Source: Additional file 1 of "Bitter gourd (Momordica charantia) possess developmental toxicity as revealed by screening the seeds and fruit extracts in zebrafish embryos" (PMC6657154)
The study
The authors put zebrafish embryos, from the eight-cell stage, in water containing serial dilutions of methanol extracts of bitter gourd (Momordica charantia) seeds or fruit, and examine survival, body form, the heart and circulation over the following days. Controls are untreated or given solvent (methanol) only.

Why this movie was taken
It shows a live embryo, apparently one treated with extract. The text cites this file for embryos given 25 µg/ml seed extract, imaged at 3 days post fertilization, but the file name does not say seed or fruit, and the match to that group is uncertain. Wild-type fish; no fluorescent marker, transmitted-light greyscale. Single panel with black borders, side view; anterior to the left is stated for the related figure. Frame interval, playback speed and scale are not given, and there is no printed clock; many frames are repeats.

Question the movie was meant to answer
What do the heart and the blood circulation look like in a live embryo exposed to the extract?

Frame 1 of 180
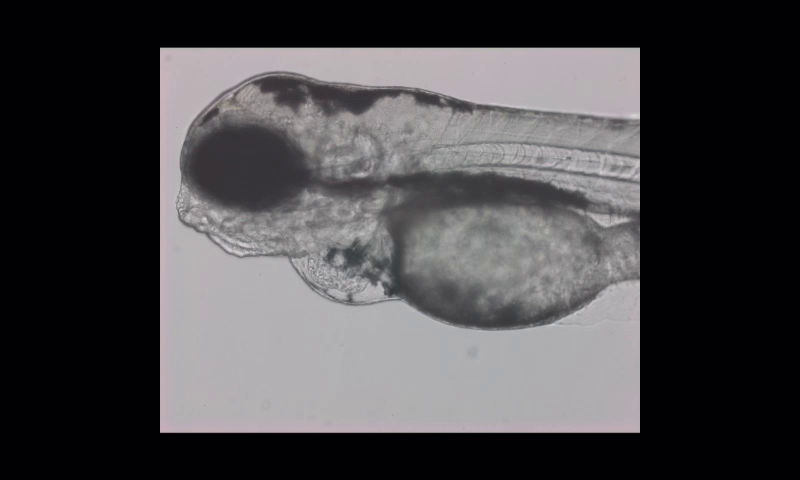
This is the heart of a zebrafish embryo, slung beneath the jaw in the pericardial cavity just in front of the yolk. By about 3 days in normal fish, pacemaker cells at the venous inflow start each beat. The atrium contracts first, then the ventricle, which drives blood through the outflow tract to the gill arches, head and trunk, while the atrioventricular valve limits backflow. Embryos this small get enough oxygen by diffusion to survive a failing heart, so the movie can ask whether an extract-exposed heart still fills, contracts in order and moves blood.

The body plan looks well advanced: the eye is heavily pigmented, the ear has its internal folds, the notochord and muscle segments run straight, and a large yolk remains. The heart wall and contents make a granular mass within the pericardium, partly hidden by melanophores. The sac bulges below the body line, with clear fluid between heart and outer wall. In the study's control movie the belly slopes smoothly from jaw to yolk without such a bulge, so this suits mild pericardial oedema, as happens when cardiac output or fluid balance falters; the two fish may differ in age. One frame catches one unknown phase of the cycle, so beating, chamber order and flow cannot yet be judged.

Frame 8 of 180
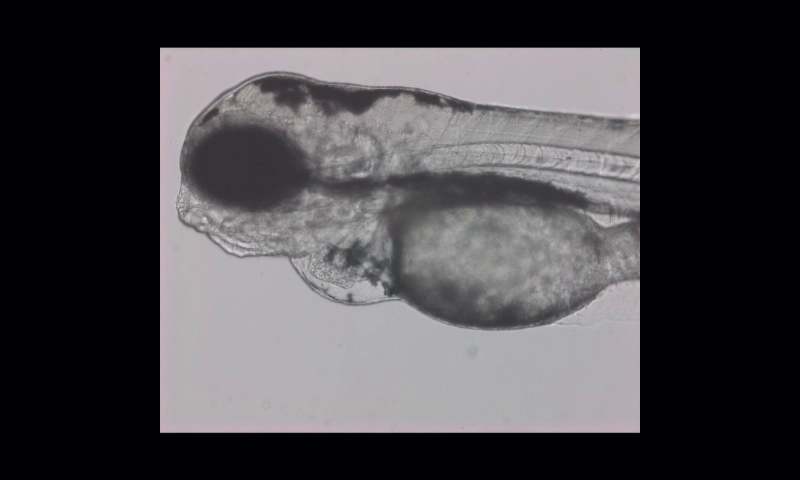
The heart is beating and blood is moving. The main visible chamber, probably the ventricle from its low, forward position, goes from broad to contracted: its granular wall draws up and inward, away from the pericardial floor. A coordinated shortening like this fits systole, when an action potential spreads through coupled heart muscle cells, calcium rises and their sarcomeres shorten together. The extract has not abolished excitation or contraction in this embryo. Each recorded instant is held for several frames, so the stillness before the change is a repeat and its speed is unknown.

Circulation shows best in the trunk. Small dark cells lie in the dorsal aorta just under the notochord and in the cardinal vein below it, and their arrangement changes completely as the heart contracts, while the notochord and muscle beside them stay the same. Red cells are therefore travelling through both vessels. The outer pericardial wall barely moves as the clear space beneath the chamber widens, which supports a fluid-filled sac. One contraction gives neither rate nor rhythm, and the cells move too far to follow, so their direction is not seen.

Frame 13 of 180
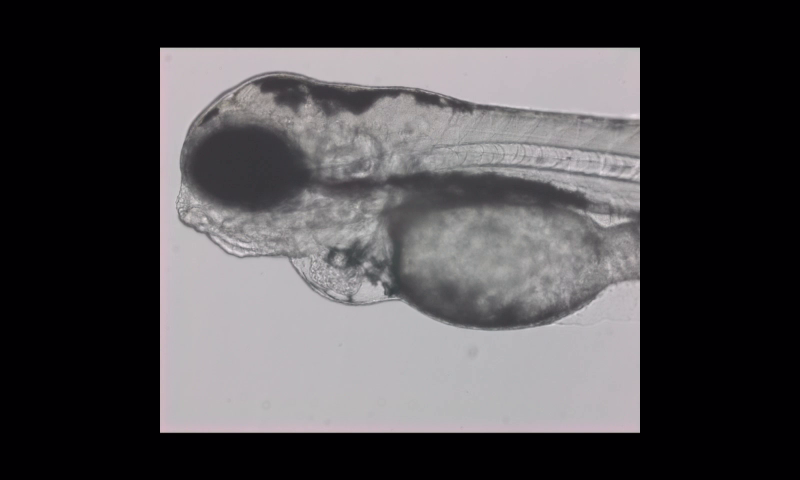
The ventricle has relaxed and refilled, so this embryo's heart completes a cycle rather than staying clenched. Its granular wall, drawn up at the last contraction, now bulges down and forward until it lies almost against the pericardial floor, taking back much of the clear space beneath it. The pericardial wall keeps its outline, so fluid is probably shifting around the heart as the chamber swells, rather than the sac itself growing.

Relaxation of this kind needs heart muscle cells to repolarise and pump calcium back into the sarcoplasmic reticulum or out of the cell, releasing the sarcomeres. In normal embryos, atrial contraction then pushes blood through the open atrioventricular valve to stretch the ventricle. Here the atrium is still hidden behind the melanophores, so the source of the filling is inferred. The cells in the dorsal aorta, distinct dots when the ventricle was contracted, are now drawn out into streaks, probably because they run faster. The exposure also changed between these two views, so this comparison alone is weak.

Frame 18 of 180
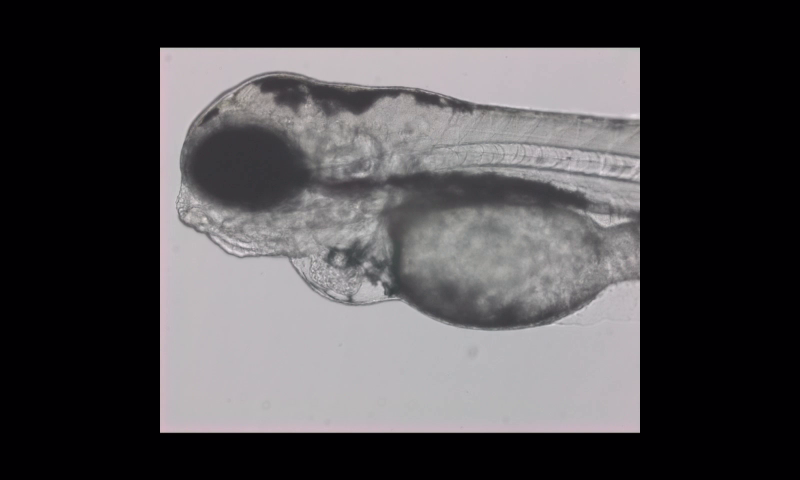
Nothing new about the heart can be read here: the whole interval is one recorded instant held on screen. The ventricle is full, with its granular wall low against the pericardial floor, its muscle cells at or near the end of relaxation, and streaked blood cells lie in the dorsal aorta.

The stillness is therefore neither a pause between beats nor a slow heart, and the unchanging blood cells do not mean that circulation has stopped. In a normal embryo the full ventricle waits only briefly for the next impulse, which is delayed in the atrioventricular canal so that the atrium can empty first. Whether this heart does the same is not shown.

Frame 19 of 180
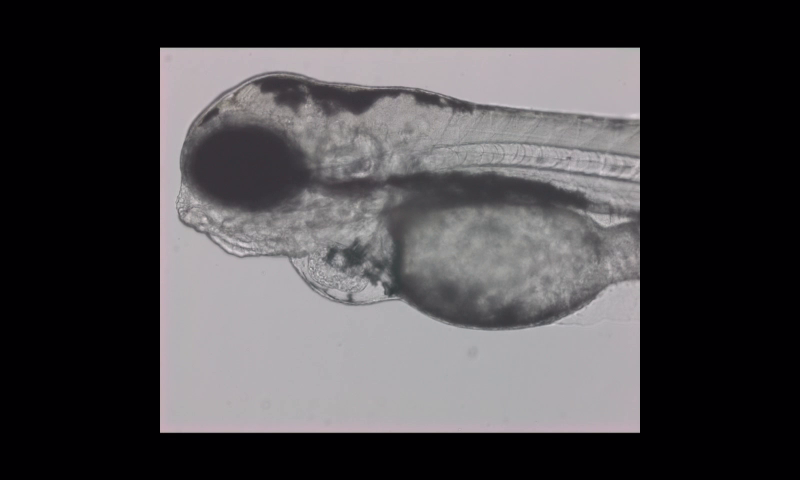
The ventricle has moved to a different point in its cycle, and the new form is a partly filled chamber rather than a contraction. The round, deep chamber of the last view gives way to a broad one stretched back toward the yolk, with a smooth curved lower rim still close to the pericardial floor. Its outline and the grain of its wall closely repeat those of the opening view, so the heart has probably returned to the same filling phase, which would mean a contraction went unrecorded between these instants.

The return of the same wall pattern suggests that excitation reaches the ventricle again and again and that its muscle relaxes the same way each time. The blood cells in the dorsal aorta are distinct dots again and entirely rearranged, as are those in the cardinal vein, so blood has moved on. The eye, jaw and yolk hold their places, so the heart moved within a still embryo. The time between the two views is unknown, so beat interval cannot be determined.

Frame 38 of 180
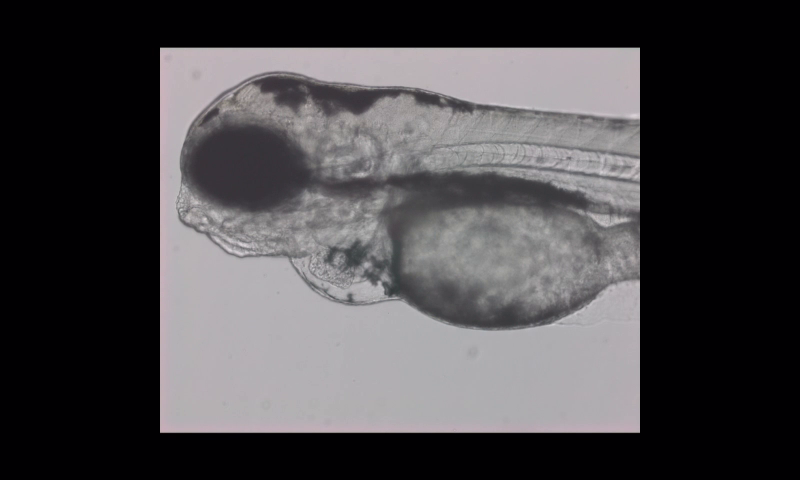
The ventricle keeps cycling: it goes from partly filled to compact, to full, and to compact again, so two contractions are caught with a filling between them. The wall draws up from the pericardial floor each time, and clear fluid fills the space it leaves while the pericardial wall keeps its outline. These four states are neighbouring recorded instants, each held for several frames.

The second contraction reproduces the first almost grain for grain, although the chamber filled in between. Blood cells would be reshuffled by a beat, so most of the grain is probably the heart wall itself, muscle cells that bunch into the same folds each time. The uneven lower edge fits such thickening. The repeat also means that the muscle shortens by a similar extent and shape from beat to beat. In the aorta and cardinal vein the cells have changed places at every instant, so blood is circulating. The hold on each view still prevents a heart rate, and backflow into the hidden atrium can't be excluded.

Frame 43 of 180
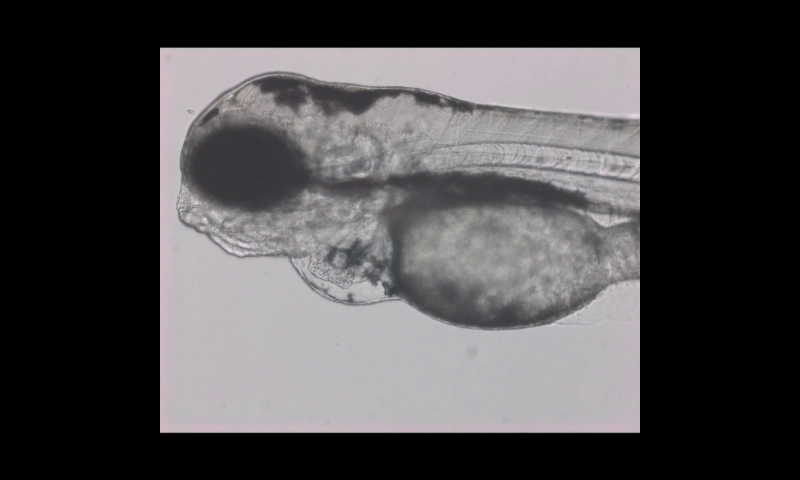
The ventricle is in its contracted form at both ends of this interval, compact and drawn up with clear fluid beneath it, and no refilling is seen. The latest frame is a new instant rather than a repeat: the blood cells in the dorsal aorta and cardinal vein have all changed places while the notochord beside them has not. The ventricle's lower edge also runs a little straighter, to a blunt corner toward the yolk, with much the same wall pattern.

Its heart muscle cells may therefore still be shortened late in the same systole, with calcium still holding the sarcomeres engaged. Alternatively, the heart may have relaxed and contracted again unrecorded, which is plausible because neighbouring instants earlier in the recording alternated between full and compact. The aortic cells are distinct dots, so they are probably moving slowly, as expected once ejection is nearly over. The duration of systole cannot be judged.

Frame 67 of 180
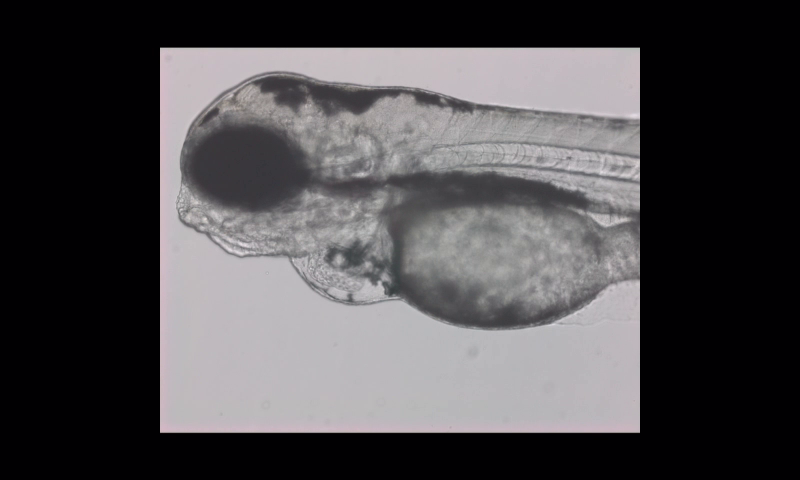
The ventricle relaxes and refills at the end of this interval, after appearing compact at every earlier instant. Its blunt lower corner rounds into a smooth rim that drops close to the pericardial floor, taking up the clear fluid space again. Its heart muscle cells have therefore released their sarcomeres as calcium was cleared, and incoming blood probably stretches the wall. The rim is smeared in this one view, which suggests that the wall is moving fast; relaxation is faster than contraction in normal zebrafish embryos [PMC2291041].

The compact views are separate moments, since blood cells in the aorta and vein are rearranged in each one. They could mean a prolonged systole, but more likely several beats were caught in similar phases: earlier instants swung between full and compact, yet specks drift through the water at the same steady rate, so the sampling hardly changed. Normal 3-day hearts beat about 136 to 276 times a minute depending on temperature [PMC2291041], fast enough for whole beats to fall between sparse samples. The aortic cells stay as distinct dots while the ventricle is compact and as it begins to fill, which fits slow arterial flow after ejection.

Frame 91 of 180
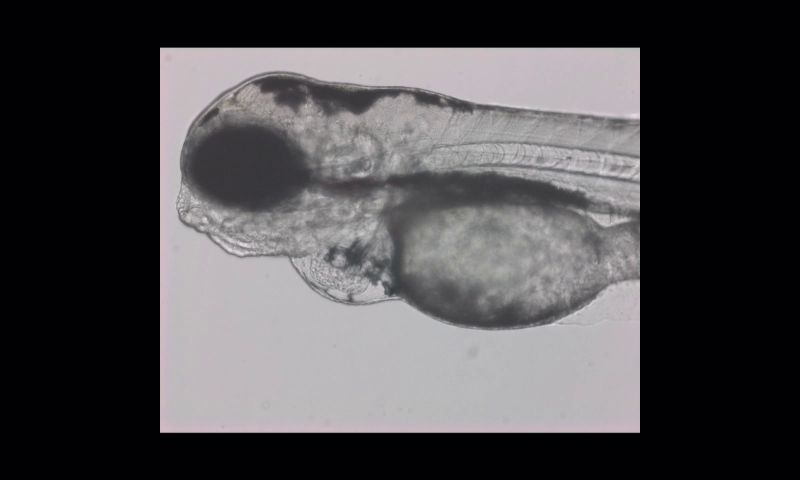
The ventricle stays full or close to full over this interval, with its heart muscle in the relaxed part of the cycle. From the elongated, low form it had while refilling, the chamber rounds up into a broad granular mass with a distinct curved lower rim near the pericardial floor. The grain is sharp again once the wall stops moving quickly, and in the first settled views it matches the opening and the filling form at frame 19, so the wall passes through the same shape on each cycle.

The fully compact form is not caught, so no complete systole can be claimed here. Blood cells in the dorsal aorta are distinct dots through most of the interval and begin to smear at the end, as if arterial flow were slow during filling and then picking up. Cells in the cardinal vein are rearranged at every instant, so venous blood keeps returning. Because beats may fall between views, the gradual change may be assembled from several cycles rather than one slow one.

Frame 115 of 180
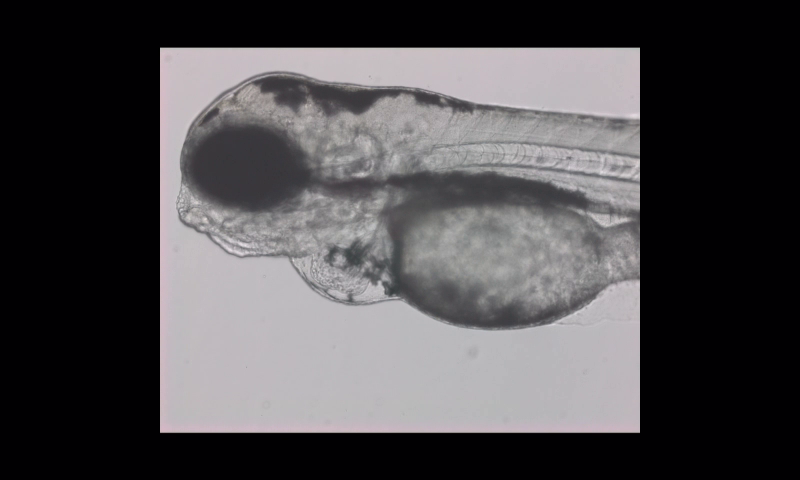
The ventricle keeps its broad form over this interval, and no large contraction is caught, yet blood in the dorsal aorta is running fast. The cells there, distinct dots during filling, are now drawn out into long streaks lying along the vessel, at the same exposure, while cells in the cardinal vein remain mostly separate. Aortic flow in normal embryos speeds up and slows down with ventricular contraction and relaxation [PMC1955438], so the heart is probably driving a pulse.

The chamber's curved lower rim stays close to the pericardial floor, with slightly more clear fluid beneath it by the end. This could be the very start of ejection, before the outline shrinks much, rather than pure rest. Alternatively the beats were sampled just before ventricular shortening and the aortic streaks come from a pulse still travelling; a slow rhythm cannot be told from similar phases of several beats. The pericardial sac neither swells nor shrinks.

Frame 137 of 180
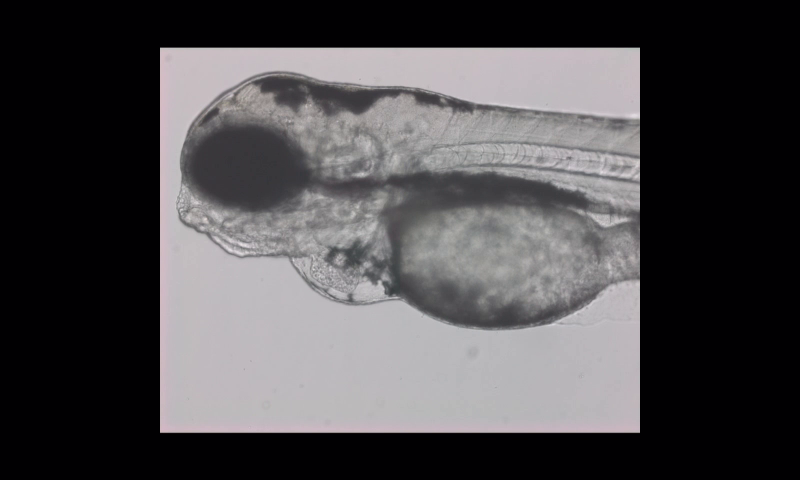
The ventricle begins to contract, so the broad state of the last interval was not arrest. The chamber first becomes rounder, its rear edge leaving the yolk side while its lowest point still almost touches the pericardial floor. Then the rear lower wall draws up, and clear pericardial fluid occupies the vacated space. The front wall has hardly moved, so this is a partly contracted chamber and not the compact form of earlier contractions.

As the chamber rounds, tissue between the heart and the yolk shifts slightly headward. The atrium lies in that region, so this may be its emptying just before ventricular systole, but the chamber is not seen and the heart could simply be pulling on its neighbours. The aortic cells remain streaked, consistent with fast flow as the ventricle ejects. The middle of the interval is a single instant held on screen for about twice as long as usual, so it is not a pause. Beat rate remains unknown.

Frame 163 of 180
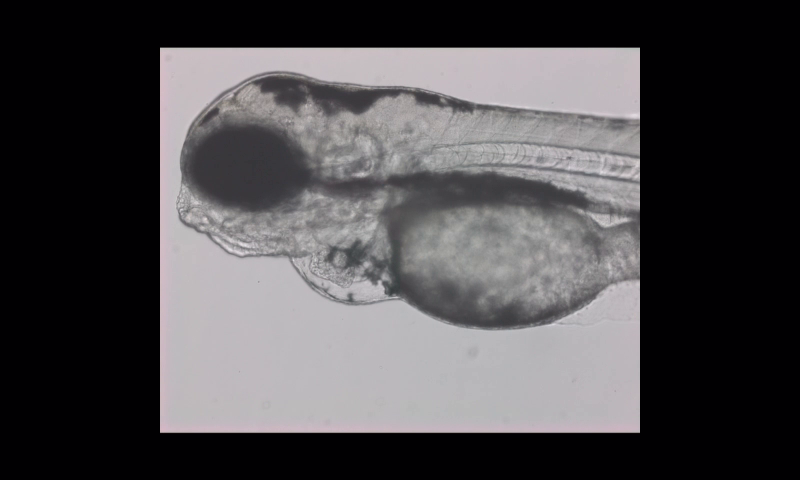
The ventricle completes its contraction at the end of this interval, after holding a partly contracted form at five earlier instants. Its front and lower wall pulls up and away from the pericardial wall, the lower edge becomes uneven, and clear fluid occupies the wider gap. The pericardial outline stays put. The wall's grain returns close to that of the compact chamber at frames 43 to 54, so it is probably folded, thickened heart muscle rather than blood left behind, and this contraction reaches a similar end point.

Blood flow changes with it. While the ventricle is partly contracted, cells in the dorsal aorta are streaked or too blurred to resolve; when it is compact they show as distinct dots. Arterial blood therefore probably runs fast during shortening and slows by the end of systole, which is good evidence that this heart drives a pulse into the trunk. Cells in the cardinal vein are visible and rearranged throughout. No cell can be followed from one instant to the next, so flow speed, backflow and beat rate remain unmeasured.

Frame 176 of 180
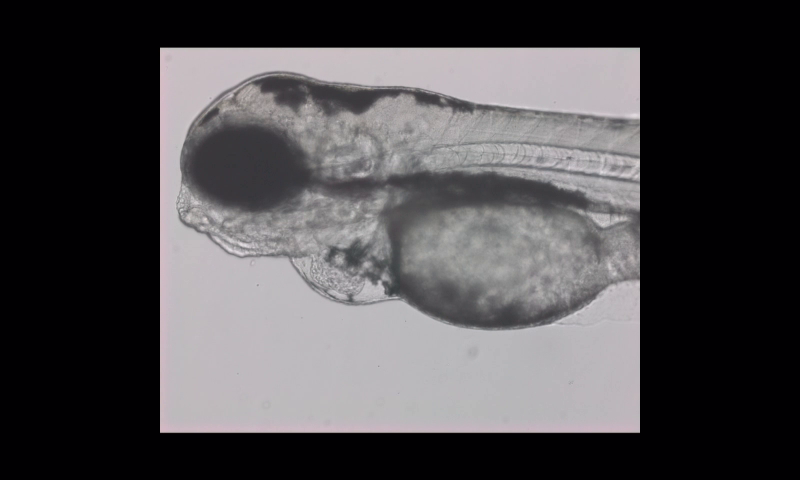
The ventricle relaxes and refills, passing through an intermediate size on the way. It is still small and bumpy at first. Its lower edge then rounds and descends partway, and finally the whole granular mass broadens until its rim nearly reaches the pericardial floor, taking up most of the clear fluid space below. Heart muscle cells must have cleared calcium and released their sarcomeres for the wall to stretch this far.

The tissue between the heart and the yolk swings slightly toward the yolk at the intermediate size and back toward the head as the chamber becomes full. That is what an atrium would do if it were full first and then emptied into the ventricle, but the chamber itself is hidden and this is a guess. Aortic cells are distinct dots while the ventricle is compact or half filled and streaks once it is full, the same pairing as before, so arterial flow rises and falls with the heart. The pericardial outline holds, consistent with a persistent, mild oedema. The extract-exposed heart keeps cycling and moving blood, at a rate and output that remain unmeasured.

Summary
A zebrafish embryo's ventricle pumps when an electrical impulse raises calcium in its heart muscle cells and sarcomeres shorten together. Calcium removal lets the wall relax and refill. Here the extract-exposed heart alternates between these states throughout. The ventricle contracts by frame 8, is full at frame 13, partly filled at frame 19, compact at 25, full at 31 and compact again from 37. It refills at frame 67, stays broad to frame 115, is partly contracted by 137 and compact at 163, and is full again at 176. Clear pericardial fluid fills the space vacated each time, while the sac keeps its outline, consistent with mild, stable oedema. Blood circulates as well: cells in the dorsal aorta, cardinal vein and vessels between the muscle segments change places from one recorded instant to the next, while notochord and muscle stay the same. The recording holds each instant for about six frames, giving some 29 separate views at unknown intervals. Whole beats probably fall between views, so the slow-looking cycle from frame 37 onward is probably assembled from several beats. The atrium stays hidden behind melanophores, so the normal atrium-first order is assumed.

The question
The movie answers most of it. The ventricle repeatedly contracts and relaxes (compare frames 18 and 43, or 163 and 176), and contracted shapes repeat closely from beat to beat. Blood is moving, so circulatory arrest is excluded. Aortic cells look like distinct dots when the ventricle is compact or starting to fill, and like streaks when it is full or shortening, so arterial flow is probably pulsatile and driven by this heart. The study's control movie shows the same moving blood in the trunk and head vessels, but no pericardial bulge, a shallower yolk and a larger eye. A further movie, labelled seed extract, shows a far more stretched heart, a larger sac and no trunk flow that could be detected, so this embryo is only mildly affected by comparison. Rate, rhythm, stroke volume, flow direction and backflow cannot be measured. One fish of uncertain age and extract group does not establish that bitter gourd caused the difference.

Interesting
First, aortic flow and the ventricle's phase are linked, but the streaks appear while the ventricle still looks full (frames 97 to 115). That may be early ejection before the outline shrinks, or beats caught out of order. Confidence in the link is moderate, in the cause low. High-speed imaging of the aorta and heart together would test it.

Second, the ventricle's grain returns almost unchanged in separate contractions (frames 25 and 37), so it is probably folded heart muscle rather than trapped blood cells. Confidence is moderate; separate red-cell and myocardial reporters would distinguish them.

Third, the mouth projects less, the eye is smaller and the yolk is deeper than in the control movie. This could mean mild developmental delay, perhaps contributing to the heart's appearance, but age, angle, magnification and normal variation could explain it. Confidence is low; age-matched untreated and methanol controls, cartilage staining and yolk measurements would test it.

